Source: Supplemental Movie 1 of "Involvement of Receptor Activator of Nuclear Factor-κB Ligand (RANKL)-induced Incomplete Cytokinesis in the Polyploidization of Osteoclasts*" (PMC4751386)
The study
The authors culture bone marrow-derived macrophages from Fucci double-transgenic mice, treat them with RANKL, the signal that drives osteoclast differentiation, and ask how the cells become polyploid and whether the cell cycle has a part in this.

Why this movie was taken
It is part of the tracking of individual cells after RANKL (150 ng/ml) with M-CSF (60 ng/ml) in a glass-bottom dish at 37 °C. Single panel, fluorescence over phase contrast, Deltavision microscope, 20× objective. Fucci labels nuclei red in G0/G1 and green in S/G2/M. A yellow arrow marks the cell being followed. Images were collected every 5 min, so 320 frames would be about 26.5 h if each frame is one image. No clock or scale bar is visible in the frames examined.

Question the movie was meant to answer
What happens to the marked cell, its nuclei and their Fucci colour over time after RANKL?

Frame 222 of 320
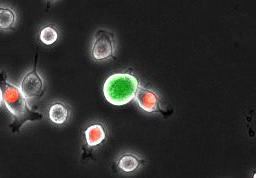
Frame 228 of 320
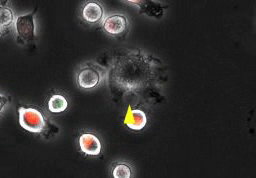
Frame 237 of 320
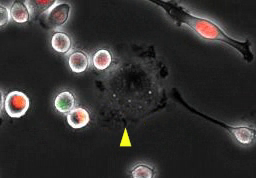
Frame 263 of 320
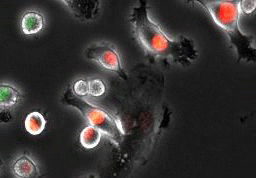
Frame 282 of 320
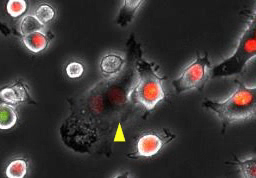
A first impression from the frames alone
Two nuclei enter mitosis and two larger nuclei emerge. Two geminin-positive nuclei are clear at 210, and two Cdt1-positive areas are clear at 263 and 283, not four. In G1 each nucleus at 283 looks wider and farther from its partner than at 146, the matching stage one cycle earlier. Both chromosome sets probably shared one bipolar spindle. If so, nuclear number stays constant while the DNA in each nucleus doubles, so counting nuclei would underestimate polyploidization. DNA was not measured, and flattening or hidden nuclei remain possible.

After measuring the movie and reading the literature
Two-nucleus cell divides into two bigger nuclei
One future osteoclast with two nuclei enters mitosis, starts to split, rejoins, and again holds two nuclei, each covering about 1.5 times the area; the source paper already shows this cell and calls it a binucleated 8C cell.

What this movie cannot test comes first. It has no chromosome, spindle or DNA label, and my control for cell flattening failed at the key frames. Doubled DNA in each nucleus and a shared bipolar spindle are inferences, from one cell.

What is seen is clear. The marked macrophage has already failed one division and carries two nuclei. Both are green until frame 218. At 219 green fills the rounding cell, at 223-224 it has two lobes, and by 225-226 it is one body again. Two red nuclei follow, and the same cell enters S phase with two nuclei at 310-320. I saw no third or fourth. The first reader's count is right.

The nuclei are larger. Summed red area was 243 +/- 13 px in the first G1 and 378 +/- 34 px in the second, a ratio of 1.56, and 1.52-1.55 at other thresholds. At S-phase entry, in green, single nuclei averaged 104 and then 160 px, a ratio of 1.54, after leaving out clipped outlines. Doubled DNA at fixed shape predicts 1.59. Against this, the cell was also about 1.24 times more spread on the usable outlines, so flattening may contribute. The wider spacing is weak evidence, since the nuclei had begun to part before mitosis.

The best reading is that chromosomes from both nuclei were parted to two poles before the furrow regressed. In 3 of 3 marked binucleated divisions, here and in Movies 3 and 4, there were two products. Only 1 of 3 kept both in one cell; the other two divided fully. So constant nuclear number with rising ploidy is one outcome, not a rule.

None of it is new relative to the paper. Figure 4A shows this very cell, and the text calls it binucleated 8C. Figure 7A draws 2N+2N becoming 4N+4N, and Figure 5B draws binucleated 8C cells yielding larger 4C nuclei. That nuclear counts miss ploidy follows directly, although I did not find it stated. What is left is an area ratio and an untested spindle idea. Liver offers a close parallel.

One side note: matching frames 62 and 219 to the figure's clock gives about 7.5 min per stored frame, not 5.

Histone and tubulin markers, then DNA per nucleus, would settle the mechanism. As a finding for the scan it is real and already published.

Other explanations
1. Flattening alone explains the size gain: about 0.05 together with no gain of ploidy per nucleus. Greater spreading (about 1.24-fold) supports a contribution, and the control failed at the key frames, so size alone does not prove ploidy. It cannot by itself explain two replicated nuclei yielding only two.
2. Four nuclei, two hidden or fused: about 0.05. Not seen at separated views 277-284 and 310-320, but widefield cannot exclude stacking or early nuclear fusion; the authors also leave nuclear fusion open in vivo.
3. Multipolar or unequal division: about 0.03. One furrow and often similar areas (204/207 px at 278) argue against, but the pair differs in other frames (230/183 px at 283), so moderate inequality is untested.
4. Slippage without segregation: about 0.01; two lobes formed.
5. Fusion with the adjoining red cell: about 0.01; it is separate at 221-222.
6. Segmentation artefact for size: about 0.03; stable across three thresholds and two colours, although outlines in the second test were selected.

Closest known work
PMC4751386 (source; opened; nearest): same cell and same conclusion, with 8C binucleated cells and 4N nuclei drawn. Left over: only an area ratio from one cell and the unproved spindle idea.
PMC3485502 (opened by keyword): hepatocyte review. Binucleated cells yield mononucleated 4n cells, and 2x4n octoploid cells exist; bipolar mitosis with failed cytokinesis raises ploidy. Differs: liver, and 2x4n is reached through mononucleated 4n cells.
PMC11090133 (opened by keyword): furrow regression in human hepatocyte organoids. Same late regression; differs in cell type, and the passages read concern mainly first binucleation.
PMC5355243 (abstract only): bipolar divisions of binucleated cells after asbestos. Same kind of division, different cells and cause.
PMC11287020 (abstract only): clustered pseudo-bipolar or multipolar mitosis after genome doubling; cell lines, not osteoclasts.

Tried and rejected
Plain red view was swamped by phase brightness; colour excess over blue was used. A global threshold lost the nuclei or caught the arrow. Nuclear area at 256-262 was too dim. The cell-spread control failed at 276-284 (outline filled the search circle) and was contaminated by neighbours at 140-142; only 148-152 and 256-260 were used. Late second-cycle green nuclei are outside the movie, so G2 sizes cannot be compared. Fusion with the adjacent red cell was rejected. Wider spacing was dropped as evidence because it began before mitosis. Movies 2 and 5: sampled frames show no second mitosis of the marked binucleated cell; Movie 5's is still green and binucleated at the end. A neighbour with two green nuclei in the main movie seems to divide near 55 but crosses the edge and was not counted.

